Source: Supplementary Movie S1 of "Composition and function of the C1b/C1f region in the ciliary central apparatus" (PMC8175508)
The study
The authors work with the ciliate Tetrahymena thermophila, a single cell that swims with motile cilia. They look for proteins of one projection on the central microtubules of the cilium, delete or reduce the genes for some of them (CFAP69, SPEF2A, CFAP246, ADGB), and compare swimming and ciliary motion with wild type.

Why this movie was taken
It is the wild-type reference for the mutant recordings. It is a single greyscale panel from a high-speed video camera, with no fluorescent marker or colour code described. Part of one living cell is in view, filmed to record its beating cilia. There are 39 frames of 128 by 250 pixels. No clock, scale bar or label is visible in the frames supplied, and frame rate and scale are not known here.

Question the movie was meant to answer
How do the cilia move over time, in what shape and direction, and how do neighbouring cilia move relative to one another?

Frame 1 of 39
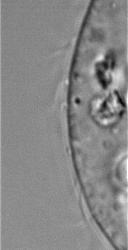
A Tetrahymena cell swims by beating rows of motile cilia, each growing from a basal body anchored in the cortex just beneath its surface. Inside each cilium, dynein motors slide nine outer doublet microtubules against one another, and radial spokes reaching toward the central pair help decide which dyneins act when. From other work, this switching gives a fast, extended power stroke and a bent recovery stroke swept close to the cell; neighbours run slightly out of phase, forming metachronal waves. The study removes proteins of one central-pair projection, C1b/C1f, so this cell, probably the wild type, should show what normal coordination looks like.

The cell is intact, its smooth curved cortex bordered by faint, unlabelled cilia. They are caught in different postures: near the upper flank a few thin shafts reach out into the medium, around the widest part they form a shallow arc, and farther down they lie almost parallel to the surface. That spread suggests cilia at different phases of the cycle, but a single frame cannot show stroke direction or wave travel. The rounded compartments packed with coarse material deeper in the cytoplasm are probably food vacuoles, consistent with a feeding cell; they offer landmarks for separating ciliary motion from movement of the whole cell.

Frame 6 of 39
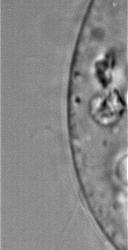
The cilia are actively cycling while the cell body only rocks: the food vacuoles and cortex step back and forth together along the flank with no net progress, so the changing fringe reflects beating rather than swimming. Around the middle, cilia leave the surface for a new stroke. They appear first as dots or short stubs beside the cortex, then as short segments leaning toward the upper end, and finally as faint traces standing well out from the cell. The dots are probably cilia seen end-on as they cross the focal plane, which fits the sideways sweep of a recovery stroke near the surface in a three-dimensional beat. On the lower flank, one cilium shows first as a short curved shaft, then as a long arc with its tip trailing down along the flank, and now only as a faint line. It seems to lengthen from the same place rather than swing, so more of its shaft has probably entered focus.

Middle cilia leaning upward while a lower one trails downward strengthens the case for a phase offset. The wave's direction remains unsettled, because single shafts cannot be followed continuously and the cell's anterior end is not identifiable.

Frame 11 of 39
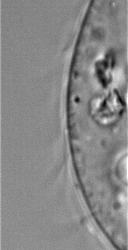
Cilia along the upper and middle flank appear to sweep together through a power stroke toward the lower end of the cell. Just after the last note they stand out as long, fairly straight shafts, some nearly perpendicular to the cortex. They then almost fade from view, perhaps blurred by speed, before reappearing tilted downward and finally folding into a fringe close to the surface. Extended shafts swinging mostly in the focal plane fit dynein-driven sliding concentrated on one side of the axoneme; a recovery stroke would more likely look bent and slip out of focus.

In forward-swimming Tetrahymena the power stroke points toward the posterior, so the upper end is probably anterior, although an unknown frame rate could alias the apparent direction.

Farther down, cilia show short stubs while the upper ones are long and inclined, so phase varies along the flank while near neighbours stay similar, as in a metachronal wave. The food vacuoles barely move, so the cell itself remains nearly stationary.

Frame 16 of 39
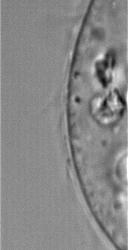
The cilia on the middle and lower flank finish their power stroke and pass into recovery, folding down until the flank carries only a narrow fringe. The long shafts that pointed outward and toward the presumed posterior lie down over the next two frames or so; the upper cilia had already folded, and a shaft near the bottom stays extended slightly longer. That staggering fits a phase lag running down the flank, but one pass cannot establish wave direction.

Small dots and stubs then appear beside the cortex, most clearly as a row just before the current frame. They are probably bent cilia sweeping through the focal plane, which supports the earlier end-on reading. A faint curved shaft reaches out from mid-flank amid this folding, so not every cilium is in recovery together. Faint shafts now projecting near the top may be the next power stroke starting. Presumably, dynein activity has switched to the opposite side of each recovering axoneme, the step that central-pair signals help time.

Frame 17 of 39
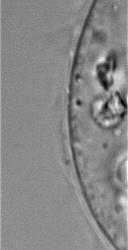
The cilia around the middle and lower flank remain in recovery while a cilium near the top is already swinging through a power stroke. Along most of the cortex the cilia still form a narrow fringe, with small bright and dark spots that fit bent shafts crossing focus. The faint shaft near the top, which stood almost straight out one frame ago, now tilts toward the presumed posterior, so the top cilia are clearly ahead of those farther down.

The food vacuoles, the two dark granules beneath the cortex and the cortex itself step together toward the presumed posterior and slightly inward, so the whole cell moves rather than its cytoplasm streaming. Similar steps, alternating in direction every frame or two, have run since the start, through power and recovery strokes alike. This one therefore says nothing special about recovery; such a fast, regular wobble is more likely vibration of the preparation than thrust from the cilia.

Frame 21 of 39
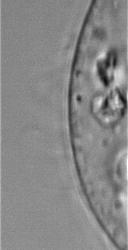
The mid-flank cilia leave recovery and start a power stroke while the top cilia are already completing theirs. Dots and stubs first lift off the cortex, as expected of bent cilia finishing recovery. One frame later a long, nearly straight shaft near the top leans strongly toward the presumed posterior, while stubs and a fainter shaft on the middle and lower flank still lean anteriorly; by now faint mid-flank traces stand close to perpendicular. The top shaft repeats a posture seen about ten frames earlier, whereas the mid-flank cilia repeat one from about fifteen frames earlier. The top cilia may therefore beat faster, so their lead need not be the fixed lag of a single wave. The angle changes gradually from frame to frame, which makes hidden extra beats less likely. The shafts are faint in the last two frames, when the cell interior also looks softer, so loss of focus probably contributes.

The food vacuoles and granules keep stepping back and forth together, now with a slight net shift toward the presumed anterior. That could be slow forward movement, but a drift of the preparation would look the same.

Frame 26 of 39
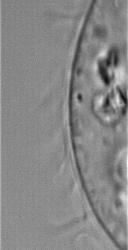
The mid-flank cilia complete the power stroke they had just begun, and the cilia farther down follow about three frames later. Faint mid-flank shafts stand close to perpendicular at first, lean clearly toward the presumed posterior two frames later, and by now lie closer to the surface. On the lower flank, bent stubs still hug the cortex when the mid-flank shafts are out; one then stands almost perpendicular, crossed by a more curved neighbour, and now the lower shafts are extended in turn. This supports a posteriorly running lag between mid-flank and lower end. Near the top a shaft stands out again while its neighbours below are folding, but as the top cilia seem to cycle faster, similar postures at the two ends need not mark one metachronal wavelength. A lower shaft sharply bent near its base but straighter distally suggests bending concentrated proximally, although projection could exaggerate it.

One nearly empty frame falls within the stroke, when the vacuoles also blur, so focus rather than a missed beat probably explains it. The vacuoles and granules jitter together with a period near 2.4 frames, far shorter than the ciliary cycle. The same rhythm, weaker, appears in two of the study's other recordings, which favours vibration over propulsion.

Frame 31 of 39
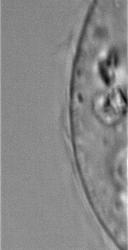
The cilia finish their power stroke in sequence down the flank and return to recovery. First a faint mid-flank shaft leans toward the presumed posterior, then a clearer one on the lower flank does the same, and by the next frame only short blurred segments remain there. This again fits a phase lag running posteriorly. A longer shaft then projects near the top while the lower flank has already folded to a thin fringe, so the two regions are clearly at different stages.

That top shaft, almost perpendicular one frame before this interval, is now inclined and then folds onto the cortex, which makes a single power stroke rather than a full cycle. It comes about ten frames after the previous one near the top, in keeping with a faster rhythm there. Dots and stubs next appear along the upper and middle cortex, and by now bowed mid-flank cilia stand slightly off the surface, probably bent shafts in recovery.

One granule under the cortex changes from round to elongated and fainter while the vacuoles keep their arrangement and also soften. It has probably tilted or shifted in focus, and says little about beating.

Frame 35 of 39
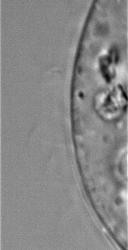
The mid-flank cilia leave recovery and unfold into a power stroke. Dots beside the cortex give way to shafts leaning toward the presumed anterior, at least one with a hooked tip. These shafts then stand farther out, closer to perpendicular, before only faint arcs remain well away from the surface. A fairly straight shaft with a curved tip fits the recovery bend travelling outward and leaving at the tip, as dynein-driven sliding starts to swing the cilium back. The same unfolding took place here about fifteen frames earlier, so these cilia repeat a regular cycle.

Cilia near the widest part are still short stubs when their posterior neighbours are already long, and project outward a frame or two later. That local order runs opposite to the anterior-to-posterior lag between the mid-flank and the lower end. The difference is small against the cycle, and the middle of the flank otherwise beats almost together, so it may reflect variation between neighbours rather than a reversed wave.

The granule beneath the cortex is round and dark again, supporting a change of tilt or focus. The vacuoles and cortex keep stepping forward and back together in the same quick rhythm, more likely vibration than thrust.

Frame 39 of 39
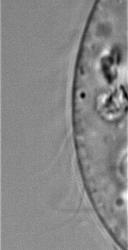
The cilia on the lower flank are still in their power stroke as the upper ones finish theirs. Mid-flank and lower-mid shafts first stand almost perpendicular to the cortex, then nearly vanish for a frame in which the cell interior is also soft. Shafts next reappear along much of the flank, mostly swept toward the presumed posterior. Their angle has advanced by the amount expected of one continuing stroke in a cycle of about fifteen frames, so this is probably the same stroke seen through a brief loss of focus. By now the upper cilia form mainly a close fringe, while a mid-flank shaft still trails posteriorly. Near the bottom, a curved shaft crosses a straighter one that is still almost perpendicular.

This again favours a posteriorly running lag from mid-flank to lower end. A similar crossing stood at the same place one cycle earlier, so the two shafts probably belong to cilia at different phases or depths that repeat their relation, rather than to cilia that have lost coordination.

The food vacuoles and cortex still wobble, but the cell now lies toward the presumed anterior of where it began and farther from the imaged medium, by roughly a sixth of a cilium's visible length. Slow forward movement or drift of the preparation would both fit. Beating persists to the end; its frequency in beats per second cannot be read without the frame rate.

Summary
The *Tetrahymena* cell beats cilia rooted in its cortex. From other work, dyneins bend each axoneme by sliding its doublets, and central-pair and spoke signals help time the switch between a stiff, posteriorly directed power stroke perpendicular to the surface and a bent recovery stroke parallel to it (PMC6208767, PMC12399478).

There is no clock, so times are frame numbers. The mid-flank cilia run through about two and a half cycles of roughly 15 frames. They lean toward the presumed anterior and unfold around frames 4–5, 18–20 and 33–34, stand near perpendicular around 6–7, 21–22 and 35–36, and sweep posteriorly by 9, 24 and 39. Between strokes they fold into a fringe with dots and stubs, probably bent recovering cilia (12–17, 27–32). The visible power stroke takes about 5–6 frames, roughly a third of the cycle. Cilia near the lower end follow about 3–5 frames later (10–12, 24–26, 39). Those near the top show shafts about every 10 frames (7–9, 16–19, 26–29, 36–38).

The cell body wobbles every 2–3 frames throughout and, from about frame 17, drifts slowly toward the presumed anterior and away from the imaged medium.

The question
The movie answers it in large part. Cilia alternate between long, fairly straight or gently curved shafts swept from the presumed anterior to the presumed posterior (4–9, 19–24, 33–39) and low, bent postures near the cortex (12–17, 27–32). The shaft angle changes smoothly from frame to frame and the same sequence recurs, so hidden extra cycles are unlikely. Neighbours over the middle of the flank beat almost together, within about a frame. The lower end lags them by up to a third of a cycle, so metachronal coordination running posteriorly is likely there, although small local differences run the other way (18–20, 33–35). The top cilia do not fit the same rhythm, so the whole flank cannot be described by one wave. Beats per second and the full three-dimensional waveform cannot be read without frame rate, scale or continuously traceable shafts; wild-type *Tetrahymena* in a later study beat at about 42 per second (PMC9776847). Without mutants here, C1b/C1f function is not tested.

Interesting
1. Cilia near the top appear to beat about three times for every two mid-flank beats (for example, matching shafts in frames 9 and 19, and in 16 and 26). They may lie nearer the anterior end and beat faster, or different cilia may take turns in the focal plane. The repeats are visible but few, so the cause is a guess. Longer recordings with single cilia marked and the oral apparatus in view would decide it.

2. The whole cell wobbles with a period near 2.4 frames, and the sharpness of its interior rises and falls about every 5.6 frames. A weaker wobble with the same 2.4-frame period appears in two of the study's other recordings, so vibration of the set-up is more likely than thrust. Short dark ticks lining the inside of the cortex are clearest when the interior is sharp (frames 11, 39) and poorer when it is soft (21, 31), so their changes are probably a focus effect. From other work, mitochondria lie in the cortex along the ciliary rows (PMC12153319) and mucocysts gather at the cell periphery (PMC9159632); either, or basal-body structures, could form the ticks. Mitochondrial and mucocyst labels and a centrin marker would tell them apart.

3. On the lower flank a curved cilium crosses a nearly straight one in frame 39, and a similar crossing stood at the same place in frame 24, one cycle earlier. They could belong to different rows at different depths, or be neighbours with a fixed phase difference. The repeat suggests an ordered relation rather than lost coordination, but projection hides depth. Fast volumetric imaging of sparsely labelled cilia would distinguish these and show whether C1b/C1f mutants change the relation.

